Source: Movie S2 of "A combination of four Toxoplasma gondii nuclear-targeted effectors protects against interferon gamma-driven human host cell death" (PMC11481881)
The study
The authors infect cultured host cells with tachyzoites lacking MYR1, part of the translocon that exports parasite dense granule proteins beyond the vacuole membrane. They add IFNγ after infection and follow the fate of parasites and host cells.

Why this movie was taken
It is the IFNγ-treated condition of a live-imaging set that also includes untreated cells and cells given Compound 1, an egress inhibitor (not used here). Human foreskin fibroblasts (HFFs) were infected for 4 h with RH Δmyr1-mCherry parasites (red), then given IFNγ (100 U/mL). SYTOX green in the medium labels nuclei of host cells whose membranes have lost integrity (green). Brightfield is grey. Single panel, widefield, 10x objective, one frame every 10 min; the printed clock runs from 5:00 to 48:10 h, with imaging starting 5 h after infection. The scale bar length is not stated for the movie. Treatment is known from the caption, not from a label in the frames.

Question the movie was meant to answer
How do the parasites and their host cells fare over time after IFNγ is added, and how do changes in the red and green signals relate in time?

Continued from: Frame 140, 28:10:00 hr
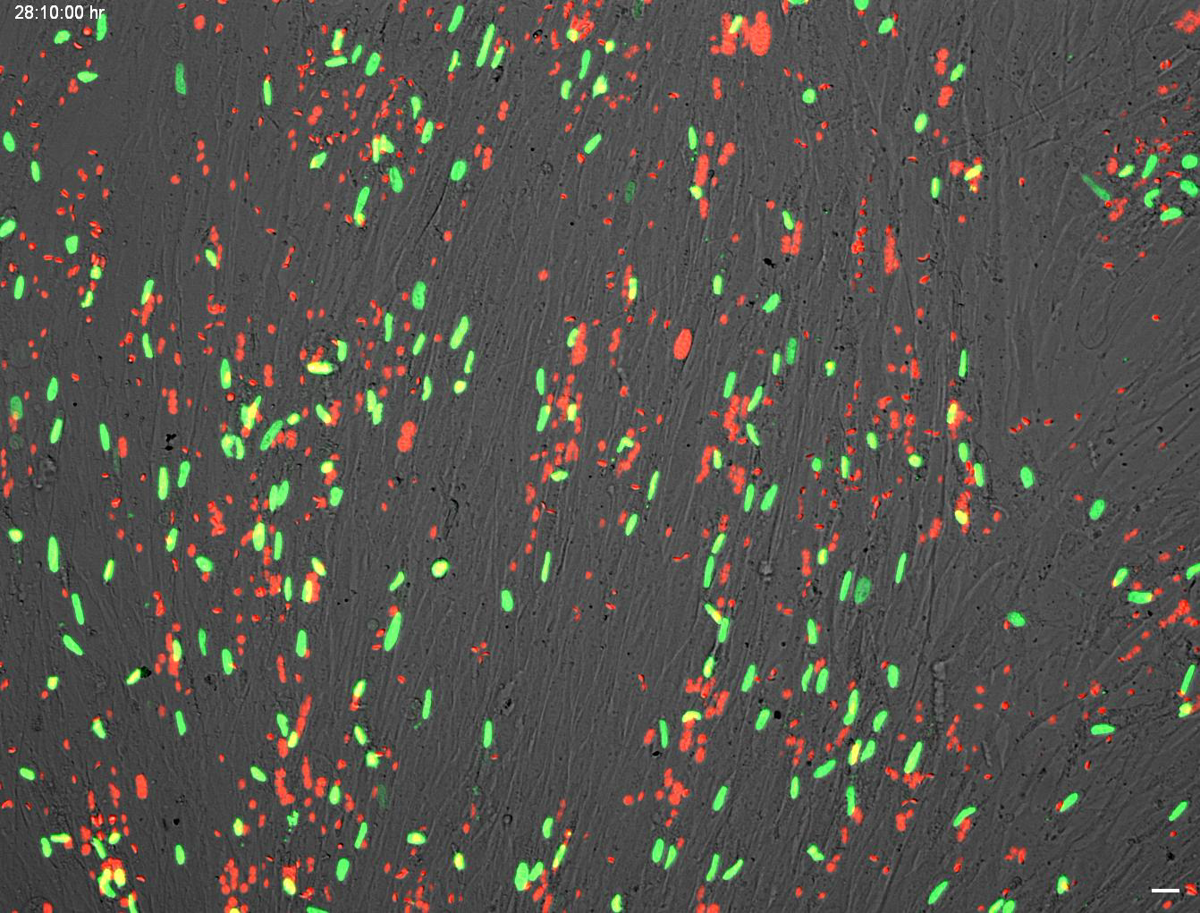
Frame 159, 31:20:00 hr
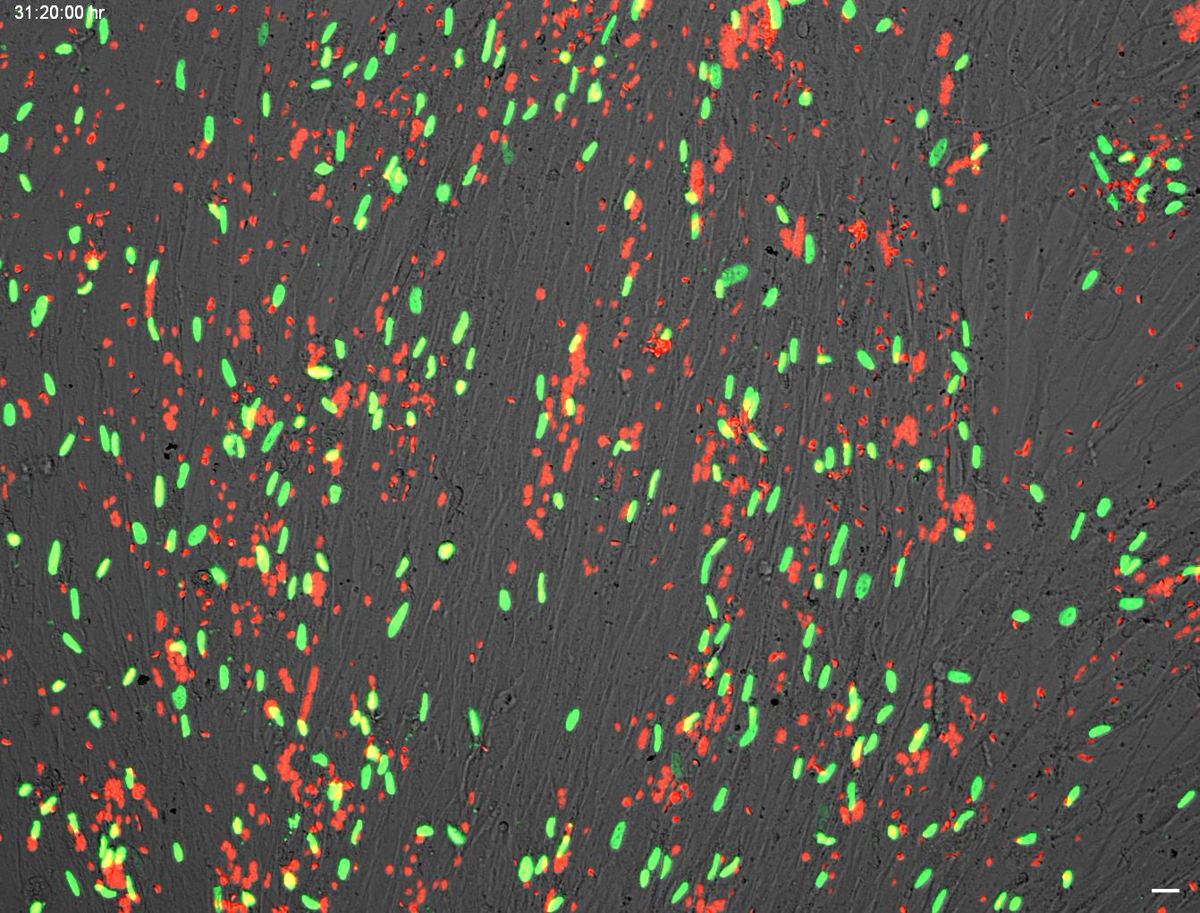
Host death continues at an undiminished pace while second-round parasites keep growing: SYTOX-positive nuclei rise from about 220 to nearly 300, still more than twenty an hour.

The large vacuole that had outlasted its neighbours loses its host by a different route. It was compact and oval at 28:50; at 29:00 the host had abruptly rounded up and blebbed, with the parasites still packed in a ball. The ball became a ragged clump only at 29:20, and SYTOX was entering by 29:30 to 29:40. Host contraction therefore came before both parasite release and permeabilisation, and most parasites stayed on the remnant. Dying host cell or early, failed egress could each explain it. At the sheet's right margin a lobed group compact at 28:50 had scattered at 29:00 beside a nucleus already stained, so its order is unresolved.

Individual nuclei still go from faint to bright within about half an hour. An elongated vacuole stayed compact beside a stained nucleus throughout, and a large mass at the upper edge of the sheet, present since the first round, is also still closed. Nearby permeabilisation therefore need not release parasites promptly.

Many reinvaded parasites now form fuller, lobed vacuoles, strengthening the case for continued division, so IFNγ has not sterilised this infection.

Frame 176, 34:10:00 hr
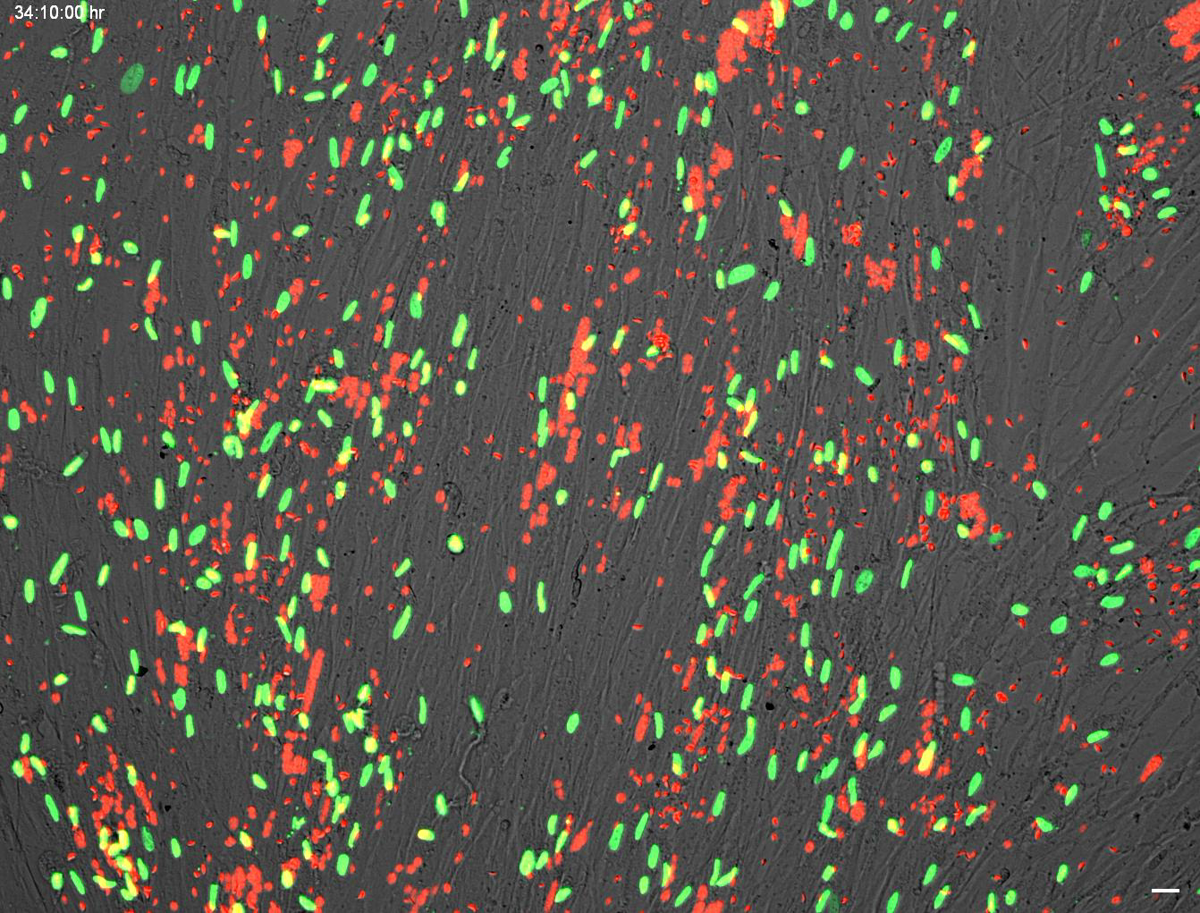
The infection is staying asynchronous: some vacuoles release second-generation parasites and lose their host cell while others keep filling. At the sheet's edge, a dense mCherry cluster still grouped at 32:20 has broken into slim, separate parasites, and several fibroblast nuclei there have newly taken up SYTOX. A chain of vacuoles held together until 33:50; at 34:00 it had come apart as a nucleus beside it first stained faintly, and ten minutes later that nucleus was bright. Dispersal and membrane failure again fall within one interval.

SYTOX-positive nuclei rise from nearly 300 to about 350, a little slower than before. Permeabilisation still varies: one nucleus with no large vacuole beside it was unstained at 32:40 and bright by 33:10, whereas a broad oval nucleus that first showed at about 32:00 stayed dim for two hours, probably through slow dye entry or without chromatin condensation.

Several big mCherry masses remain compact and some look fuller, and the elongated vacuole persists beside its stained nucleus. Growth therefore continues under IFNγ, while parasite-poor fibroblasts largely exclude SYTOX.

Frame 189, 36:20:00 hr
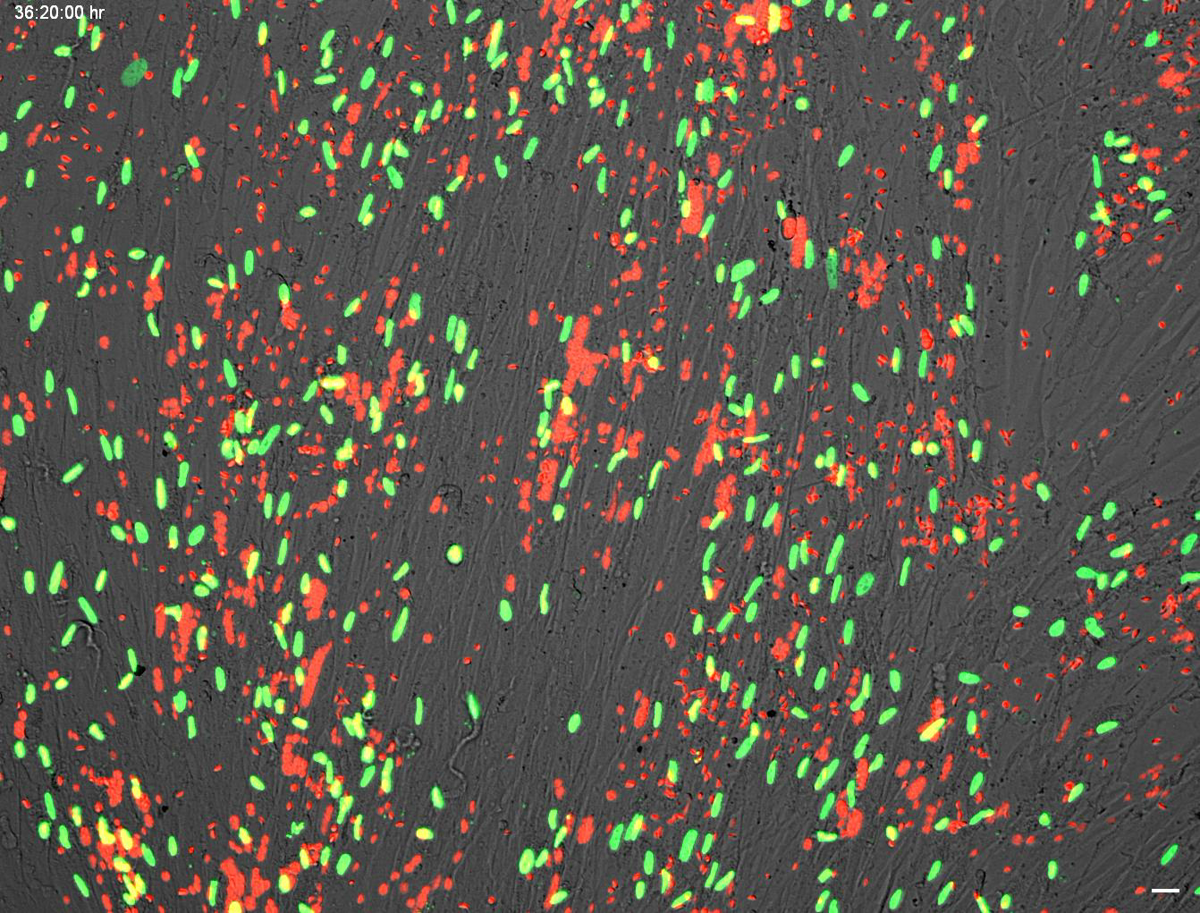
The fibroblasts are losing more of the vacuoles that had kept filling, so egress and lysis remain staggered, with only a modest net rise in SYTOX-positive nuclei. A vacuole still compact at 34:30 had scattered at 34:40 with no stained nucleus in its place; a nucleus there was faint at 34:50 and bright by 35:20. Near the sheet's right margin, another dense mCherry cluster held until 35:50, came apart at 36:00 and was spread into slim parasites by 36:20. These abrupt openings after hours of retention, with SYTOX trailing in the first, suggest active egress, but host failure too slight for the dye to show could also trigger them.

The reverse order also occurs: a nucleus beside a large lobed mass went from faint at 36:00 to bright at 36:20 while the mass stayed compact. Its parasites may have yet to respond, belong to a neighbouring host, or be unable to leave.

Other vacuoles look fuller, so growth probably continues, while the parasite-poor central fibroblasts still mostly exclude SYTOX, again tying death to infection rather than IFNγ alone.

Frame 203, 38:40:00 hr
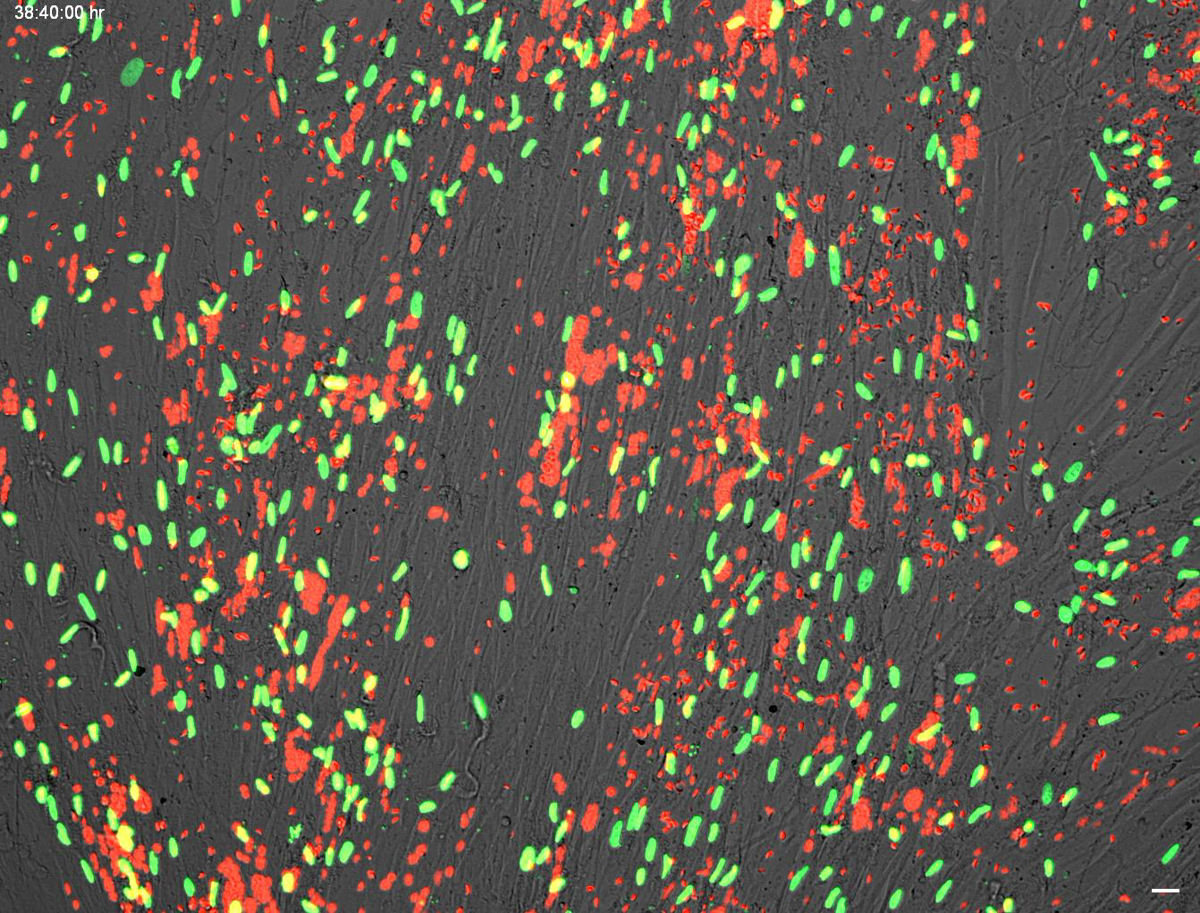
The fibroblasts are still losing long-retained vacuoles one at a time, while SYTOX-positive nuclei increase only slightly. A lobed mCherry mass compact at 37:00 had separated into slim parasites at 37:10. A dim nucleus nearby, already permeable at 36:20, had brightened long before, but a second nucleus stained at the edge of the same parasites at 37:20, just after the opening. That second one is the likelier host, in which case release came first and the earlier dead nucleus was a neighbour. Another vacuole held until 38:10 and had scattered at 38:20 beside a nucleus stained throughout, so its order is unclear. Parasites can therefore remain grouped beside a dead nucleus for over two hours, perhaps because they belong to a living neighbour or because egress is delayed.

A broad, textured nucleus newly stained by 37:30 with only sparse parasites nearby, so visible egress did not precede every death. Invasion damage or an IFNγ-primed response to a small infection could explain it.

Meanwhile, the elongated vacuole persists and several others look fuller, consistent with continued division. The parasite-poor central sheet still largely excludes SYTOX.

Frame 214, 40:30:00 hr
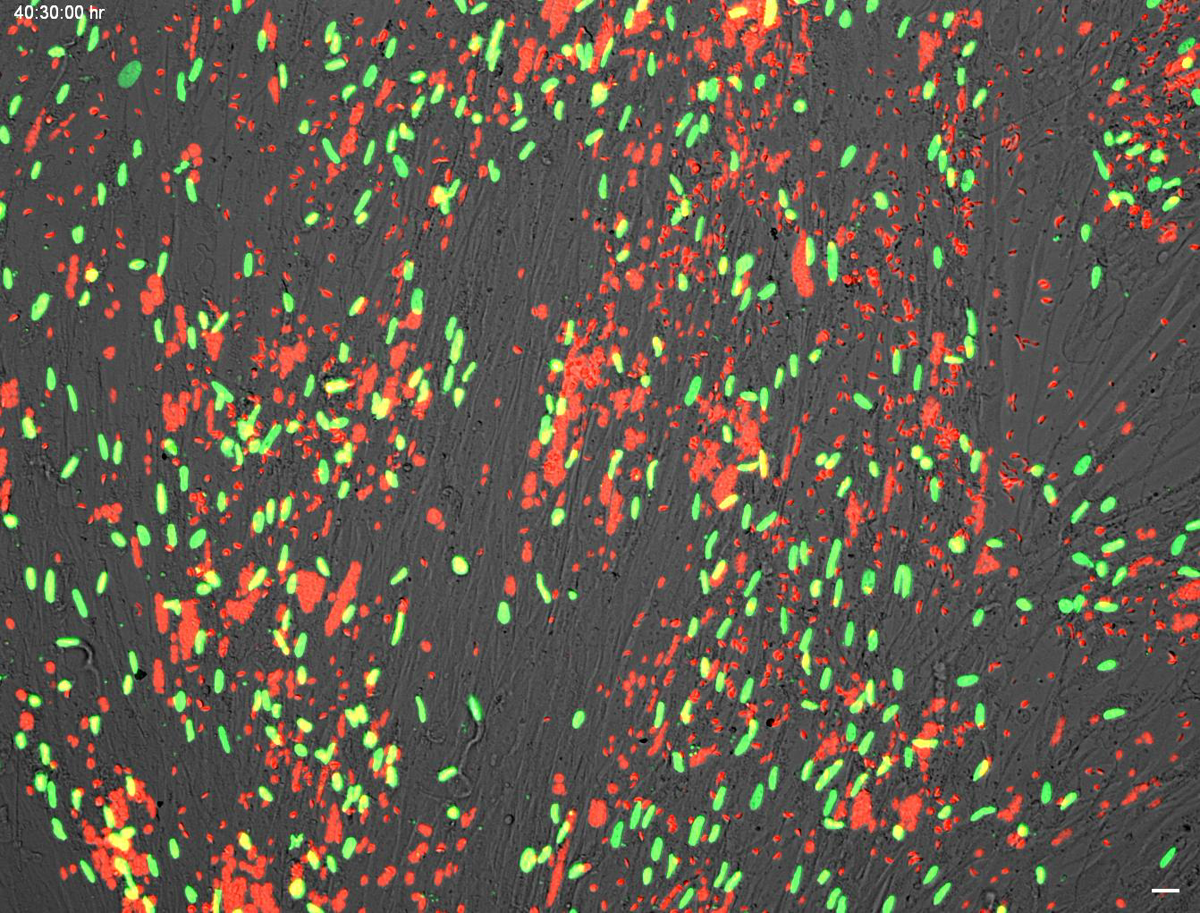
The infected fibroblasts keep losing vacuoles abruptly, releasing more parasites toward lightly infected neighbours. Near the sheet's right-hand band, an mCherry mass compact at 39:10 had scattered at 39:20 beside a broad, textured nucleus newly stained with SYTOX. That nucleus was narrower by 39:40, probably because its chromatin condensed. Egress and host membrane failure fell within a single 10 min interval here, so their order is unresolved. In the left-hand band another mass opened over the same ten minutes, with its nucleus only faint at 39:20 and bright at 39:30.

Beside the central sheet a small vacuole compact at 40:10 had come apart at 40:20 as a nucleus there began to stain, and that nucleus was bright at 40:30. The large lobed mass nearby stayed compact until 40:20, then its upper part broke into distinct parasites by 40:30 with stained nuclei long present beside it. If one belongs to its host, egress followed membrane loss by hours; otherwise those nuclei are dead neighbours. Another nucleus went from dim at 39:00 to bright by 39:20 among vacuoles that remained grouped.

Slim parasites now lie farther into the sparsely infected fibroblasts on the right, fitting gliding and possible reinvasion. The elongated vacuole persists, and most parasite-poor fibroblasts still exclude SYTOX.

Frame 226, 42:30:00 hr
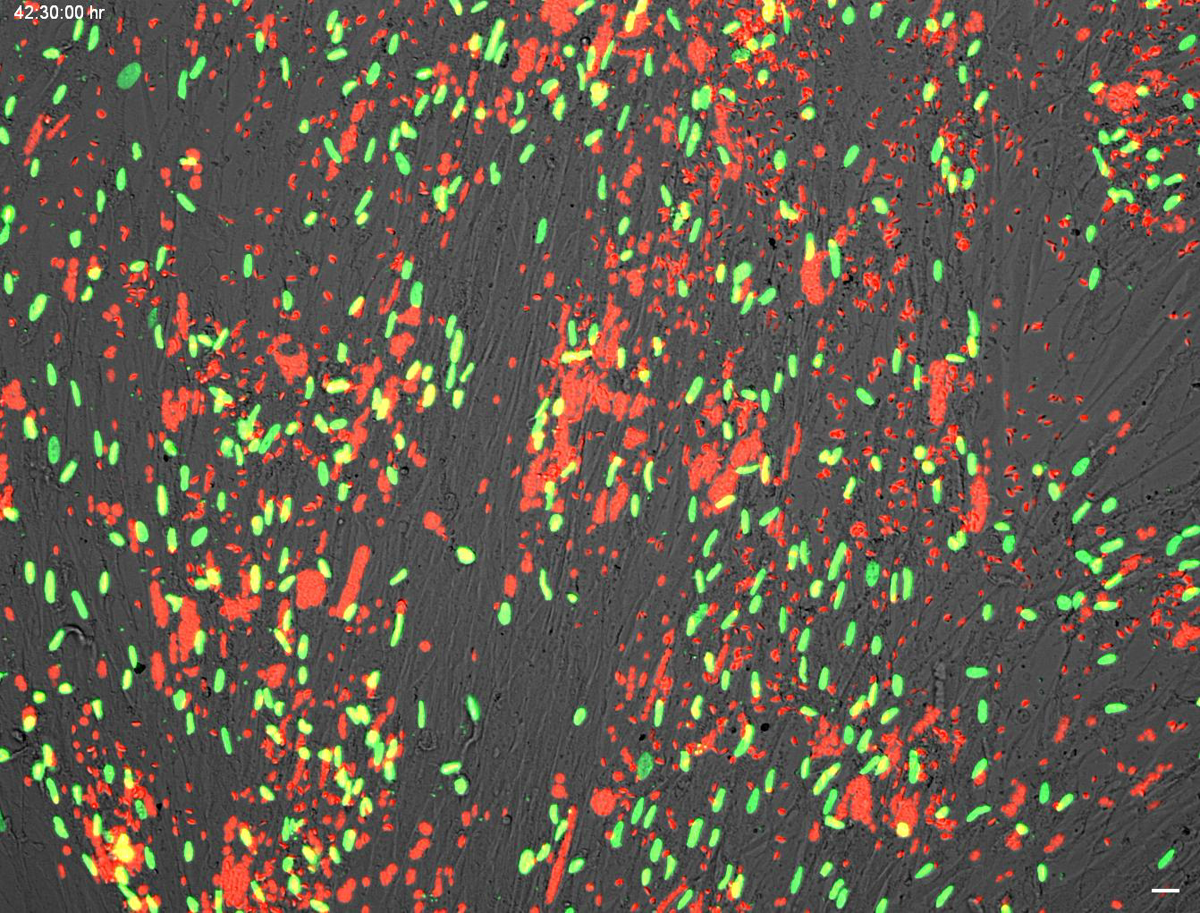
The infected fibroblasts keep lysing at staggered times, mostly just after their parasites come loose. The upper part of the central mass had separated at 40:30; a nucleus took up SYTOX among those parasites at 40:40 and another by 41:10. Those are likely its hosts, and the nuclei stained for hours beside it were dead neighbours. The lower part stays dense, probably because other vacuoles or hosts there are intact. At the sheet's upper edge a mass loosened at 40:40, with a nucleus stained at its tip by 40:50. Lower in the sheet an elongated vacuole, intact at 41:00, was gone at 41:10, and a broad, textured nucleus stained there from 41:20 among scattered parasites while a rounded vacuole nearby stayed compact. That nucleus remains broad to 42:30, so its chromatin has not condensed as quickly as in many earlier deaths.

Egress also continues late in the interval. A lobed vacuole in the left band was compact at 42:10, loosened at 42:20 and scattered at 42:30, as a nucleus beside it first showed SYTOX; the two older stained nuclei touching it were therefore probably neighbours. Dense groups in the lower-left band loosened too.

Other masses look fuller, probably through growth, while the elongated vacuole followed earlier persists and parasite-poor fibroblasts still largely exclude SYTOX.

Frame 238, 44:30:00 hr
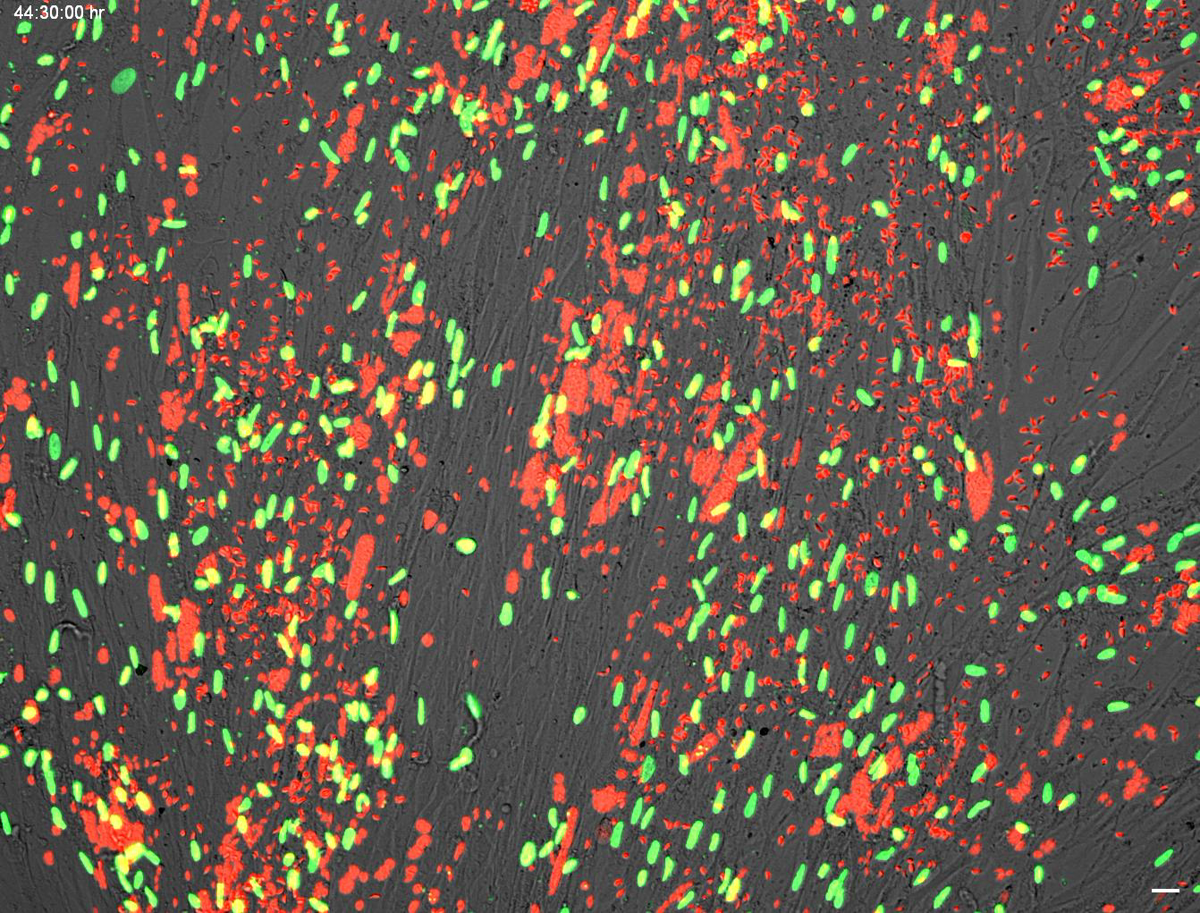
The infected fibroblasts lose several more large vacuoles within minutes, with membrane failure following each opening closely. A mass between two long-stained nuclei was compact at 42:30 and scattered at 42:40 with no new staining; a third, textured nucleus appeared beneath it at 42:50 and brightened. Another mass, also flanked by two dead nuclei, held until 42:40 and had dispersed at 42:50 around a dim third nucleus. If the third nucleus is the host's in each, the dead pairs were neighbours, and egress came before or with lysis. A further mass held until 42:50 and had dispersed by 43:10.

In the left band, a ring-shaped mass and a rounded vacuole both held until 43:30 and had scattered at 43:40. The ring probably wrapped around its host nucleus: a compact stained nucleus lies there in the same frame, so permeabilisation and opening fell within ten minutes.

One nucleus permeabilised without such release, by 44:10 in the sparsely infected central sheet, next to a small mCherry body. Elongated vacuoles persist and the central masses look fuller, so growth probably continues.

